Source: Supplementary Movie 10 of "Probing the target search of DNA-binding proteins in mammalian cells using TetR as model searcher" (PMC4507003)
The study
The authors use bacterial DNA-binding proteins, mainly TetR, in living human U2OS cells to study how such proteins move in the nucleus and find their binding sites. The binding sites are repeated many times at one engineered genomic locus.

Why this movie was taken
It looks at a second bacterial protein, LacI, in U2OS 2-6-3 cells, whose locus carries lacO (LacI-binding) and tetO repeats. Part A is a FRAP (photobleaching) experiment on NLS-LacI-GFP: four nuclei side by side, outlined in white, with arrowheads on a bright spot, probably the locus; the first frames are labelled "Before FRAP". Part B is single-particle tracking of NLS-LacI-HaloTag: two rows of three panels, nuclei outlined in white, a yellow circle probably marking the locus, and coloured trajectories overlaid at right. What differs between the rows and between the left and middle panels is not stated. Scale bars are drawn without a length; the units of the printed counter in part B and the timing are not given.

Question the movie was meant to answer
How does LacI move and interact with DNA in the nucleus of human cells?

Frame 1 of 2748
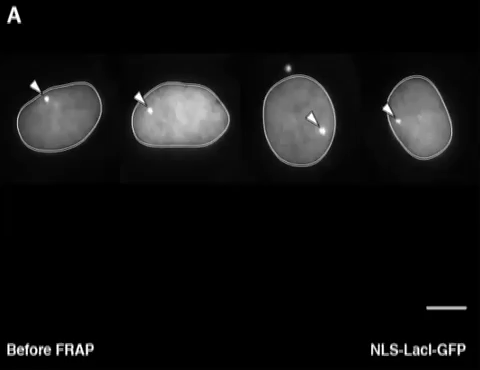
NLS-LacI-GFP, a bacterial repressor carried into human nuclei by its localization signal, is divided here between a large searching pool and a small pool held on its target. In bacteria, LacI grips its operator tightly through paired DNA-binding domains, and it also touches non-operator DNA weakly, which helps it search. Human chromatin has not evolved to work with LacI, so the protein serves as a fairly neutral probe of how a DNA-binding protein explores a nucleus. The only dense cluster of strong sites should be the integrated lacO array.

Before bleaching, each of the four nuclei shows one compact LacI focus, marked by the arrowhead and probably the array, where many repeats concentrate bound molecules. The remaining LacI fills the nucleoplasm diffusely and little signal lies outside, so import is effective. The second nucleus is brighter throughout, probably because that cell expresses more LacI. Both pools are presumably near steady state, but a still image cannot show whether molecules are exchanging.

FRAP can test that: once GFP is bleached in a chosen region, signal returns there only as unbleached LacI replaces bleached molecules. What the recovery reports depends on which pool is bleached. In the nucleoplasm it reports movement through native chromatin, and at the focus it would report operator binding and rebinding among neighbouring repeats.

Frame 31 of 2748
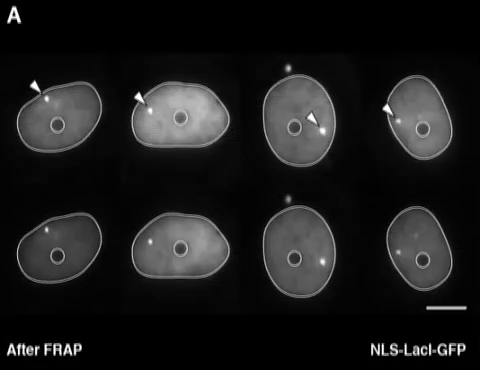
LacI in the general nucleoplasm, rather than at the array, is being challenged here: GFP has been destroyed in a small circle within each nucleus, leaving a dark hole where LacI had been diffuse. The brief whiteout just before is probably light from the bleaching pulse, not a rise in LacI. The arrowhead foci lie outside the circles and stay bright, so the recovery will report how LacI moves through native chromatin, not how it exchanges at the array.

The bleached molecules are presumably still there, only dark, and the hole should refill as they mix with fluorescent neighbours. The nucleoplasm around the circles is already roughly a tenth dimmer than before, as expected if bleached LacI is spreading out, although stray bleaching light would do the same. A purely diffusing protein would usually blur such a hole very quickly, so its clear edge hints that LacI is slowed by weak, repeated contacts with non-operator DNA. Without a known delay after bleaching, this remains tentative.

A second row of the same nuclei now appears. Its holes are deeper, at about half the surrounding signal against six-tenths in the upper row, so it probably shows a slightly earlier moment after the bleach.

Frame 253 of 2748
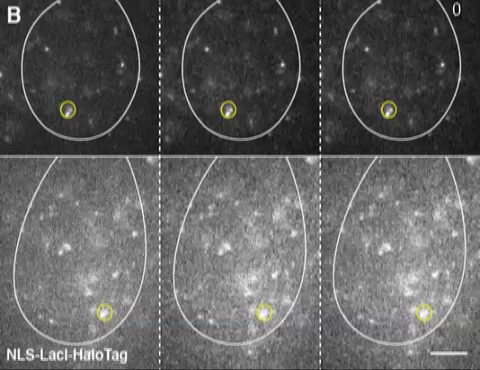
NLS-LacI-GFP is mobile across native chromatin: in the upper row, unbleached molecules moved into the dark circles and bleached ones dispersed. All four holes behaved alike. About half of the lost contrast returned within roughly 20 frames, most of it within 70, and by the end each circle matched its surroundings as well as before the bleach. No long-held fraction is therefore detectable there, and contacts with non-operator DNA are probably brief, though without a time scale I cannot say how much they slow LacI. The lower row kept its holes unchanged and is probably a frozen post-bleach reference. The array foci stayed bright, but were not bleached, so their exchange remains untested.

The movie now turns to sparsely visible NLS-LacI-HaloTag in two other nuclei. Both circled loci hold bright signal, consistent with operator-bound LacI. The other points are probably molecules pausing on chromatin, while faster ones blur into haze. Some points lie outside the nuclei, so not every one need be DNA-bound. No trajectories have built up yet, so dwell times are unknown.

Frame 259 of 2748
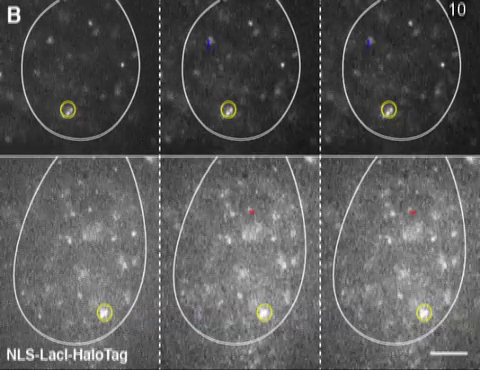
LacI behaves differently at its target than across the rest of the nucleus: both circled arrays stay occupied, while most points elsewhere change from one image to the next. The bright cluster in the middle of the lower nucleus is still there at counter 5 but gone by 10, and new points have appeared elsewhere. This fits brief contacts with non-operator DNA, though bleaching or leaving the focal plane would also end a signal.

The first trajectories suggest differing mobility. In the upper nucleus, one molecule shifts a short way in two steps and ends dimmer and more diffuse, probably drifting or sliding between weak sites. The tracked molecule in the lower nucleus barely moves, as expected for one held on chromatin.

A few points off the array also persist, including one near the edge of each nucleus, so some contacts there may last longer, although stuck dye could look the same. Persistence at the array does not yet show long residence, since many neighbouring operators allow replacement or rebinding.

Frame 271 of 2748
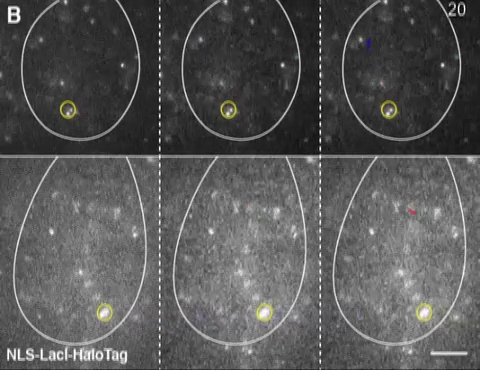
Off the array, LacI continues to turn over while both arrays stay occupied, and the first tracks have now ended. The short paths in both nuclei are gone or nearly gone from the middle panel by counter 20 but remain at right, so that panel probably accumulates tracks while the middle one shows only current ones. The molecule in the lower nucleus that barely moved was therefore held only briefly before it unbound, bleached or left focus. A point near the end of the upper track could be the same molecule after a longer jump, or a new arrival.

In the upper nucleus, a LacI point not far from the array appears by counter 15 and is still there at 20, which fits a somewhat longer pause on non-operator DNA. The point near that nucleus's edge never moves, so it remains a candidate for stable binding or stuck dye. The upper array now resolves into two points, perhaps separate LacI molecules on different repeats.

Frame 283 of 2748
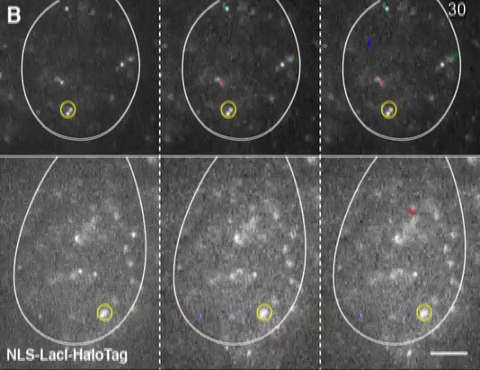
Some LacI molecules are now outlasting their neighbours off the array, so contacts with native chromatin appear to vary in duration. In the upper nucleus, the molecule near the array seen since counter 15 is still there at 30 and its track has barely spread, which strengthens the case for a longer pause on non-operator DNA. A second point beside it at 30 is probably a new arrival, since the first remains. A mid-nuclear point in the lower cell also holds its place from 20 to 30.

Two other tracks near the upper nucleus's boundary extend over short distances, suggesting LacI that drifts locally or makes short hops rather than staying fixed. Elsewhere turnover continues: the point beside the earlier ended track has gone, and the lower nucleus shows new points and a diffuse patch, probably several molecules or blurred fast ones.

Both arrays stay occupied, the upper one still as two points, but replacement there cannot be excluded.

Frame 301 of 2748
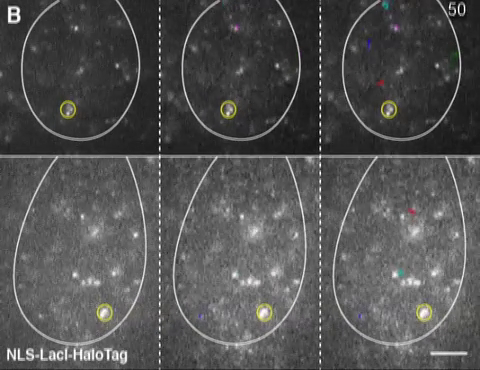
Longer LacI contacts with native chromatin are now ending while new ones begin, so most of these pauses look finite rather than permanent. In the upper nucleus, the track of the molecule near the array stops by counter 40, and the two boundary tracks are gone by 45. A new molecule appears at 45 and holds its place at 50. The mid-nuclear molecule in the lower cell stays compact through 45. At 50 a point sits just beside its accumulated track, either the same LacI after a short hop or a neighbour. Unbinding, bleaching and focal loss remain indistinguishable.

A dim point near the lower nucleus's edge, tracked since about 30 but present on the same spot since the first image, is still there at 50, making it the strongest candidate here for long-lived binding or stuck dye. The upper nucleus's edge point, which had kept its place, has shifted slightly inward, so it is either mobile or was replaced.

Both arrays remain occupied. The upper one looks less clearly double at 50, possibly because one molecule left or bleached.

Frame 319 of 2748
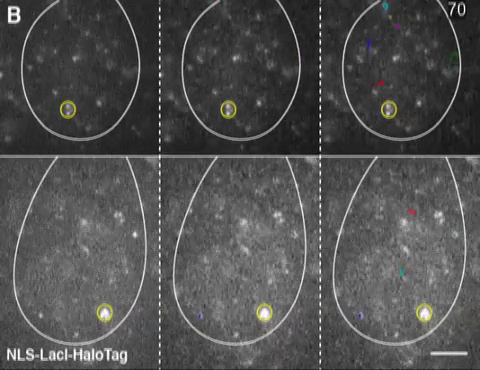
LacI contacts off the array now show a wide spread of durations: most end quickly, while a few last much longer. In the lower nucleus, the cluster of bright points in mid-nucleus at counter 50 is gone by 55, and those that replace it also change between images. Yet the dim molecule near that nucleus's edge, visible since the first image, is still in place at 70, as is a brighter point near the opposite edge. Tight binding, perhaps at operator-like sequences, would explain them, though stuck dye remains possible. These need not be two separate classes, since residence times of some introduced DNA-binding proteins fall on a broad continuum that blurs specific and non-specific binding [PMC8286828].

In the upper nucleus, the molecule that arrived at 45 stays until about 60 with little spread, then leaves, bleaches or loses focus by 70. The edge point there disappears by 60, which argues against a permanently stuck particle.

Both arrays remain occupied, and the upper one again shows two points, weakening my suggestion that one molecule had been lost at 50. Replacement between images is still possible.

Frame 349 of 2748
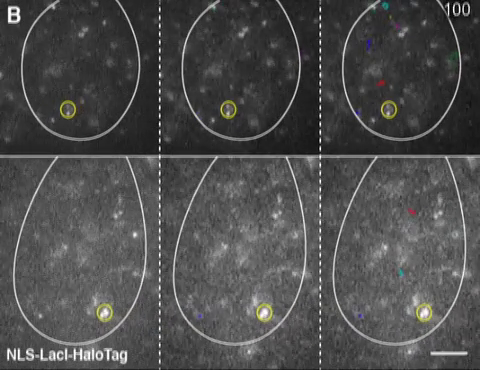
LacI keeps sampling native chromatin briefly, while a few sites hold a molecule far longer than the rest. In the lower nucleus, two bright mid-nuclear points are present at counter 85; one lasts to 90 and neither remains at 95, a short pause of the kind expected for weak non-operator contacts. Yet the dim molecule near that nucleus's edge, tracked since 30, has still not left by 100 and its path has hardly spread. The brighter point near the opposite edge is also in place at 100, although it was hard to separate from neighbours around 80. Stuck dye is still not ruled out for either.

In the upper nucleus, a new track appears near the edge by 85 and stays compact to 100, probably another longer pause.

Both arrays remain occupied. The upper one of the two points in the upper array is fainter at 100, perhaps from bleaching, focus or unbinding. A diffuse patch next to the lower array at 95–100 may be mobile LacI nearby, but out-of-focus molecules would look similar.

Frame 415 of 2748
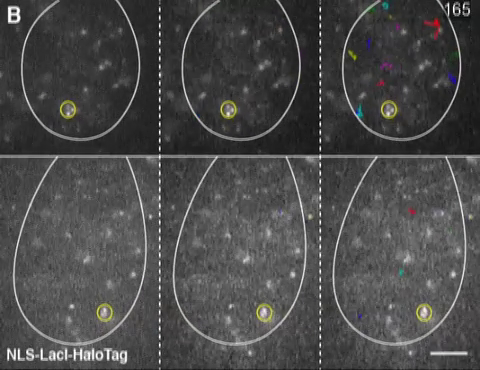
The LacI contacts that looked most durable off the array now falter. In the lower nucleus, the brighter point near one edge, present since the first image, disappears at counter 135 and does not return by 165. The dim molecule near the opposite edge behaves differently. Its track ends after 160, but its signal is dark at 155, back on the same spot at 160 and dark again at 165. Such flicker fits a dye that blinks, or LacI leaving and rebinding one site, so the end of a track need not be the end of a contact. Long-lived binding and stuck dye both still fit.

In the upper nucleus, one LacI molecule moves along the boundary region from about 105, then turns and travels further by 155 before its track ends. It probably drifts with loosely held chromatin or hops between weak sites.

The upper array brightens by 140 and remains brighter at 165, with more than two points suggested, probably because new LacI arrived. The lower array is dimmer at 165, from unbinding, bleaching or focus, so array occupancy is not fixed.

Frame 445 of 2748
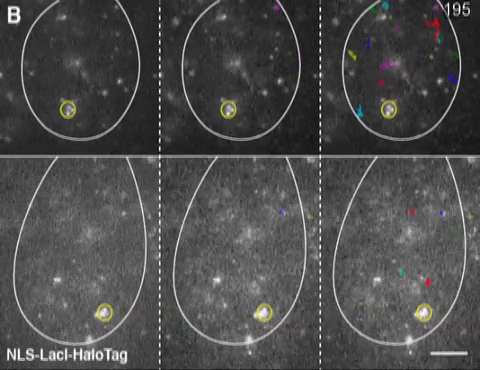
LacI keeps probing native chromatin with contacts of mixed length, while the arrays continue to hold it. In the lower nucleus, the dim molecule near one edge, dark at counter 165, is back on exactly the same spot at 175 and from 185 to 195. Its dark spells were therefore probably dye blinking rather than final unbinding, although refilling of that site by another LacI would look alike. A molecule caught above the array at 175 shifts a short way by 185 before its track ends by 195, fitting a brief contact followed by a local hop or slide, or simply chromatin motion. Another molecule near the nucleus's edge is tracked on its site from 165 to 195, a place that has carried signal since about 55. A tracked point just outside the same nucleus persists almost as long, probably stuck dye or background, so persistence alone cannot prove DNA binding.

In the upper nucleus, a molecule near the boundary is followed only around 175–180, and other short tracks then start nearby.

The lower array, dimmer at 165, is brighter at 190–195, with a point now at its border. This suggests that the array gained LacI, although focus could contribute, and no molecule is seen travelling in. The upper array still shows about three points, so its earlier gain has lasted.

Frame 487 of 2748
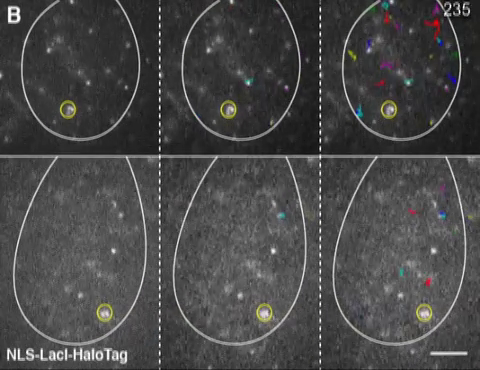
LacI contacts with native chromatin still range from brief to long, and the long ones now show some local movement. In the lower nucleus, the dim near-edge molecule visible since the first image is finally lost between counters 210 and 215, after outlasting nearly every other contact there. The second near-edge site, tracked from 165, flickers around 205 but still carries signal at 235. Its track seems to be replaced by a second one almost on top of it, so this could be one molecule whose track restarted or a new LacI at the same place. The two sharp points deeper in that nucleus at 235 were absent at 230, consistent with fresh, brief arrivals.

In the upper nucleus, a molecule tracked from 220 shifts stepwise toward the nuclear boundary by 230, probably hopping between weak sites or drifting with chromatin. Another, in mid-nucleus, makes a shorter sideways shift.

Both arrays stay occupied. The upper one brightens briefly at 215–220, probably as another labelled LacI binds and is soon lost, and then no longer resolves clearly into three points. The lower one looks less bright by 230–235. Unbinding, bleaching or focus could each explain the losses.

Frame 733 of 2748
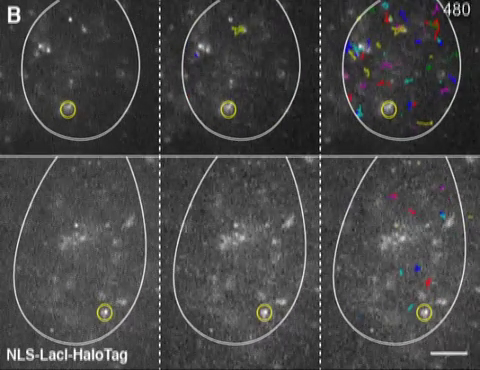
LacI's search has now touched much of the upper nucleus, where the accumulated short tracks spread widely. Few extend far, which suits brief contacts with local movement; fast excursions between contacts would blur and escape tracking. The tracks crowd most near one side, where several bright points sit together at 480. One spot there held LacI at about 225–285 and holds it again from 460, so it may be accessible DNA that LacI revisits, though chance is possible. One molecule followed at 480 wanders back and forth within a small area, probably on mobile chromatin or rebinding nearby.

In the lower nucleus, a mid-nuclear point switches on in one step at 375 and is still on the same spot at 480, suggesting a long contact. The near-edge site held at 235 also has signal at 275 and 320, but not at 360. Diffuse clusters come and go, probably mobile or out-of-focus LacI.

Both arrays stay occupied, but their brightness moves in steps. The upper one dims at about 290, recovers by 340 and dims again by 440 before brief gains from 470. The lower one brightens by 360, then becomes smaller and more compact after about 430. Arrival and loss of individual LacI molecules is the simplest reading, though bleaching, blinking or focus could contribute. A short track beside the lower array does not show LacI entering.

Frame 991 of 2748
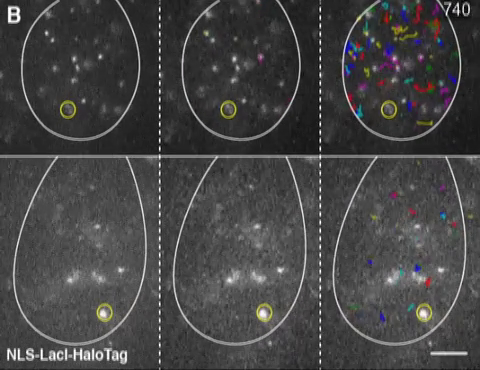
LacI keeps turning over on native chromatin, and its longer contacts end abruptly. In the lower nucleus, the mid-nuclear site occupied since counter 375 keeps a steady signal until 655 and then drops in one step, as when a single dye bleaches or its molecule leaves. A faint remainder stays on exactly the same spot through 740, and the point had barely shifted throughout, so stuck dye or a camera artefact is at least as likely as tight DNA binding. A tracked molecule near that nucleus's edge holds its place from 585 to 685 and is gone by 695. The bright group between mid-nucleus and the array at 740 is mostly new, so short visits continue alongside these pauses.

In the upper nucleus, a point in place since about 420 vanishes in one step after 550. Some LacI there covers more ground while tracked: one elongated path appears by 525 and a curved one by 695. Both fit repeated nearby rebinding or hopping along chromatin, though linking neighbouring molecules could lengthen a track.

The arrays diverge. The lower one dims in one step at 650 and is bright again from about 720, probably from LacI exchange. The upper one stays bright until 710 and falls to faint by 720, while many nucleoplasmic points look sharp. General defocus is therefore unlikely, leaving unbinding, bleaching or the array shifting in depth.

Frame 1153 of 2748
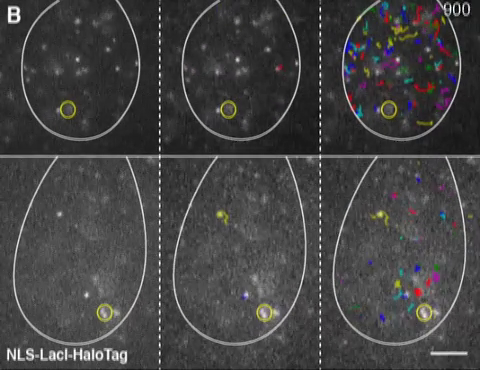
LacI at the upper array now looks more like a sparse coming and going than a standing pool. A bright point reappears in the circled locus from about counter 755 to 800, then is gone by 805, leaving only faint signal through 900. A visible return makes a lasting shift of the array in depth less likely; bleaching or unbinding, with occasional replacement by labelled LacI, fits better. The point just outside the circle at 900 is not shown entering. The lower array steps down at 765 and keeps dimming, but stays occupied.

In the lower nucleus, the mid-nuclear group rearranges through 795 and then thins out. One molecule near the array holds its site from about 820, its compact track ending by 875. Another, followed at 870–910, leaves a curved path unusually long for this nucleus, probably LacI hopping between weak sites or riding mobile chromatin.

In the upper nucleus, a bright point near the boundary, in place since about 675, scarcely moves at all and vanishes in one step after 840. Its steady brightness and single loss are what one dye would show. Its stillness fits LacI held tightly on quiet chromatin near the envelope, but dye stuck to the glass would look the same.

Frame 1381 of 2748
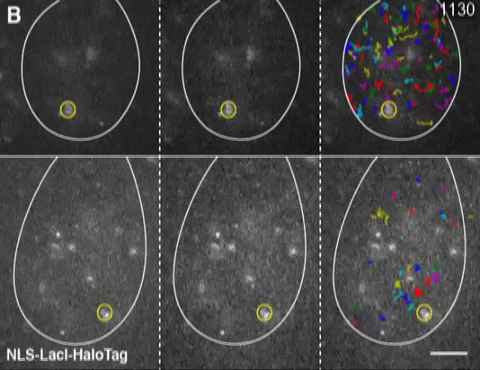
LacI reappears at both arrays as nucleoplasmic visits keep turning over, so array occupancy looks dynamic rather than simply running down. The upper array stays mostly faint from counter 900, with LacI visible there at 1035 and 1105 for only about one image each, and then shows a diffuse bright patch at 1110–1135. The lower array dims by 940, stays faint to 1060 and gains a brighter, compact point from about 1065 that is still present at 1130. Bleaching alone cannot restore signal, so labelled LacI probably arrived from the mobile pool. No molecule is seen entering, and a focus change or a blinking dye could contribute.

Off the array, the upper nucleus has many points at 900, a fresh group at 1055 and mainly two diffuse patches at 1130, probably mobile or out-of-focus LacI. A site near its boundary, filled at about 985, still holds signal at 1130, one of the longest contacts in that nucleus. In the lower nucleus, the long curved track extends only slightly before ending by 940. A site near one edge carries signal from 930 to 995, with a point a short distance away at 1015: a local shift or another arrival. The mid-nuclear points at 1130 are mostly new.

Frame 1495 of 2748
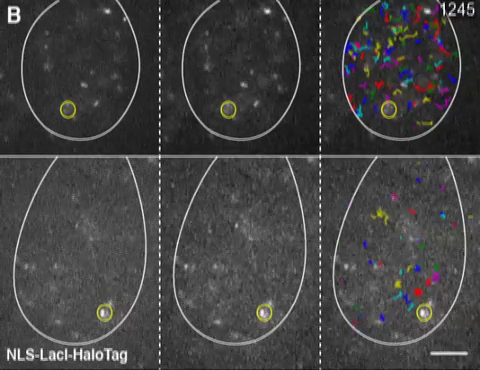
LacI at the lower array is lost and then regained within this interval, the clearest sign so far that occupancy there turns over. The array is bright until counter 1135 and drops in one step by 1140. It stays faint apart from a weak, diffuse gain around 1155. A compact LacI point sits just outside the circle at about 1170–1180, and at 1185 the array is bright again while that outside point is no longer distinct. Capture of that molecule by an operator is an attractive guess, but no track links the two positions. The regained signal lies at a different place within the array from the one lost, so another LacI molecule is more likely than the same dye blinking back, unless the array itself moved. The array then stays occupied through 1245. The upper array instead fades after 1135 and stays faint, so its last gain was short-lived.

Off the array, the lower nucleus's mid-nuclear points are mostly gone by 1150, while hazy patches, probably mobile or out-of-focus LacI, come and go. In the upper nucleus, the near-boundary site filled since about 985 loses its signal by 1225, a long but finite contact. Elsewhere near that boundary, LacI signal recurs from 1170 to 1245 with small shifts, fitting repeated visits or moving chromatin.

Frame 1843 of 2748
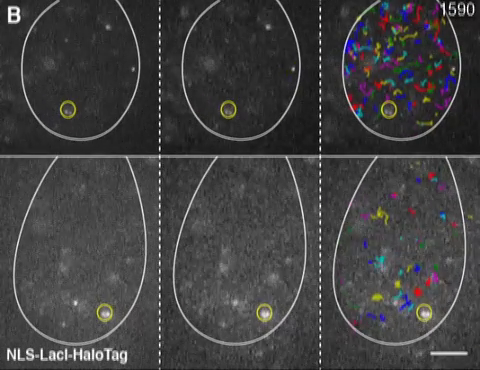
LacI stays almost continuously visible at the lower array while it keeps making finite contacts with native chromatin. The array's bright signal persists from counter 1245 to 1590, resolving into two adjacent points by about 1270 and again at the end. It is therefore retained longer than most signals elsewhere, through stable operator binding, replacement or rebinding among repeats.

In the same nucleus, one molecule is followed at a mid-nuclear site from about 1270 to 1450, its path thickening into a small tangle before tracking ends. This fits a long contact on locally moving chromatin, or repeated rebinding nearby. A second contact, tracked at 1460–1500, also leaves a compact patch. The cluster deep in the nucleus at 1360 blurs by 1420 and later disperses, more like transient visits than a second stable target.

In the upper nucleus, short tracks start and end at different places, with few sharp points left at 1590. Its array gains a bright point at about 1320–1325, when other LacI points cluster just outside the circle. That gain is lost within a few images, which suits a brief capture or a passing molecule; none is tracked in. Weaker points remain in the array for much of the time to 1590, with another short brightening near 1565, so it is poorly occupied rather than empty.

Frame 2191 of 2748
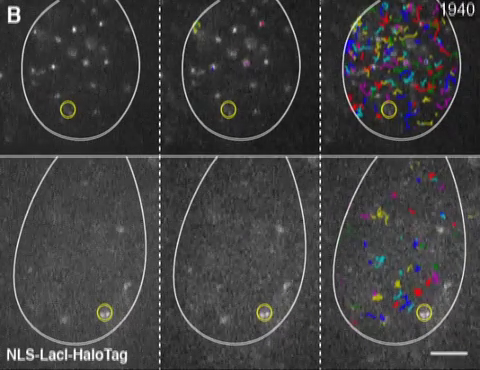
LacI at the lower array goes through another cycle of loss and regain. The array stays bright to about counter 1775, steps down at 1780, is faintest at 1840–1850 and is bright again at 1860–1900 before dimming, with two adjacent points suggested at 1940. A sharp mid-nuclear point at 1825 argues against general defocus. The regained point lies where one had been before, so either a labelled LacI took the place or the same dye blinked back.

LacI comes close to the upper array without being caught. One molecule, tracked from 1780 to 1820, first moves toward the circled locus, turns beside it and heads for the nuclear boundary, the longest path seen in this nucleus. Repeated short contacts or slow diffusion would explain it, and it shows that a near approach need not end in stable binding. The array itself holds a point at its edge from about 1750 to 1805 and is then faint.

The upper nucleus shows few points at 1590 but about a dozen, many sharp, by 1940, so more LacI is pausing on native chromatin or coming into focus. The lower nucleus now shows fewer distinct points than early on, perhaps through bleaching, yet a dim site near its pole carries signal from about 1560 to 1880, longer than nearly every other contact off the array.

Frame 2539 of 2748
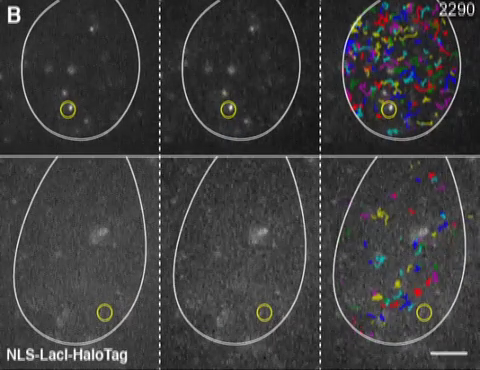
LacI molecules come and go at both arrays, each on its own schedule. The lower array is weak at counter 2000, brighter at about 2030–2075 and lost by 2130. It flares at 2170, keeps one point until 2215, then drops in one step and is empty through 2290. LacI points elsewhere in that nucleus remain distinct at 2230, so unbinding or bleaching is more likely than general defocus.

The upper array gains a dim point at about 2105 that brightens by 2150, fades and is gone by 2260. The array is empty at 2260–2275, the lowest level so far, and at 2285 a brighter point appears at a different place within the circle. This is probably a second LacI binding a different repeat, not the first dye blinking back, although movement of the array cannot be excluded. A point lies just outside the circle for much of 2165–2235, but no track shows entry.

Off the array, several sharp LacI points appear in the lower nucleus at 2055 and a different set at 2115, giving way to haze by 2170. Even so, that nucleus shows only about a third as many distinct points per image as at the start, so bleaching has probably thinned the visible pool. The elongated mid-nuclear patch at 2290 is probably several molecules or blurred, mobile LacI.

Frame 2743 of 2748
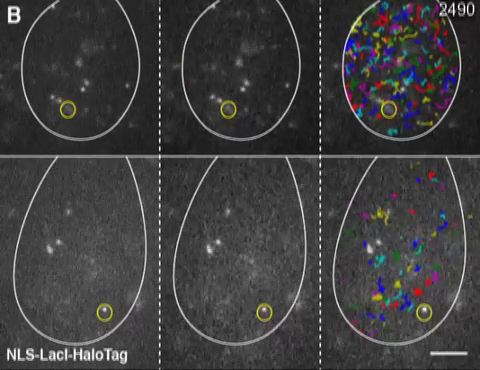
LacI is regained at the lower array and lost from the upper one, each time in a single step, as expected if only one labelled molecule is visible. The lower array, empty at counter 2290, gains a compact point at about 2305 that keeps its place through 2490, while clusters elsewhere in that nucleus form and disperse. It lies at a different place within the array from the point lost at 2220, so it is probably another LacI on another repeat. The upper array's point, present since 2285, stays with only brief dimming until 2455 and is gone by 2460. Sharp points nearby at 2490 argue against general defocus, leaving unbinding or bleaching. Such steady single points, each outlasting most contacts elsewhere, fit stable operator binding, though replacement or rebinding among repeats could look the same.

Off the array, one LacI in the upper nucleus stays tracked on its site from 2325 to 2430, a longer pause that also ends. In the lower nucleus, a molecule followed from 2425 to 2475 shifts a short way before its track ends, probably by hopping or riding mobile chromatin.

As the movie closes, LacI appears to search through many finite contacts with native chromatin and to be retained longer at its operators. Capture was never directly seen.

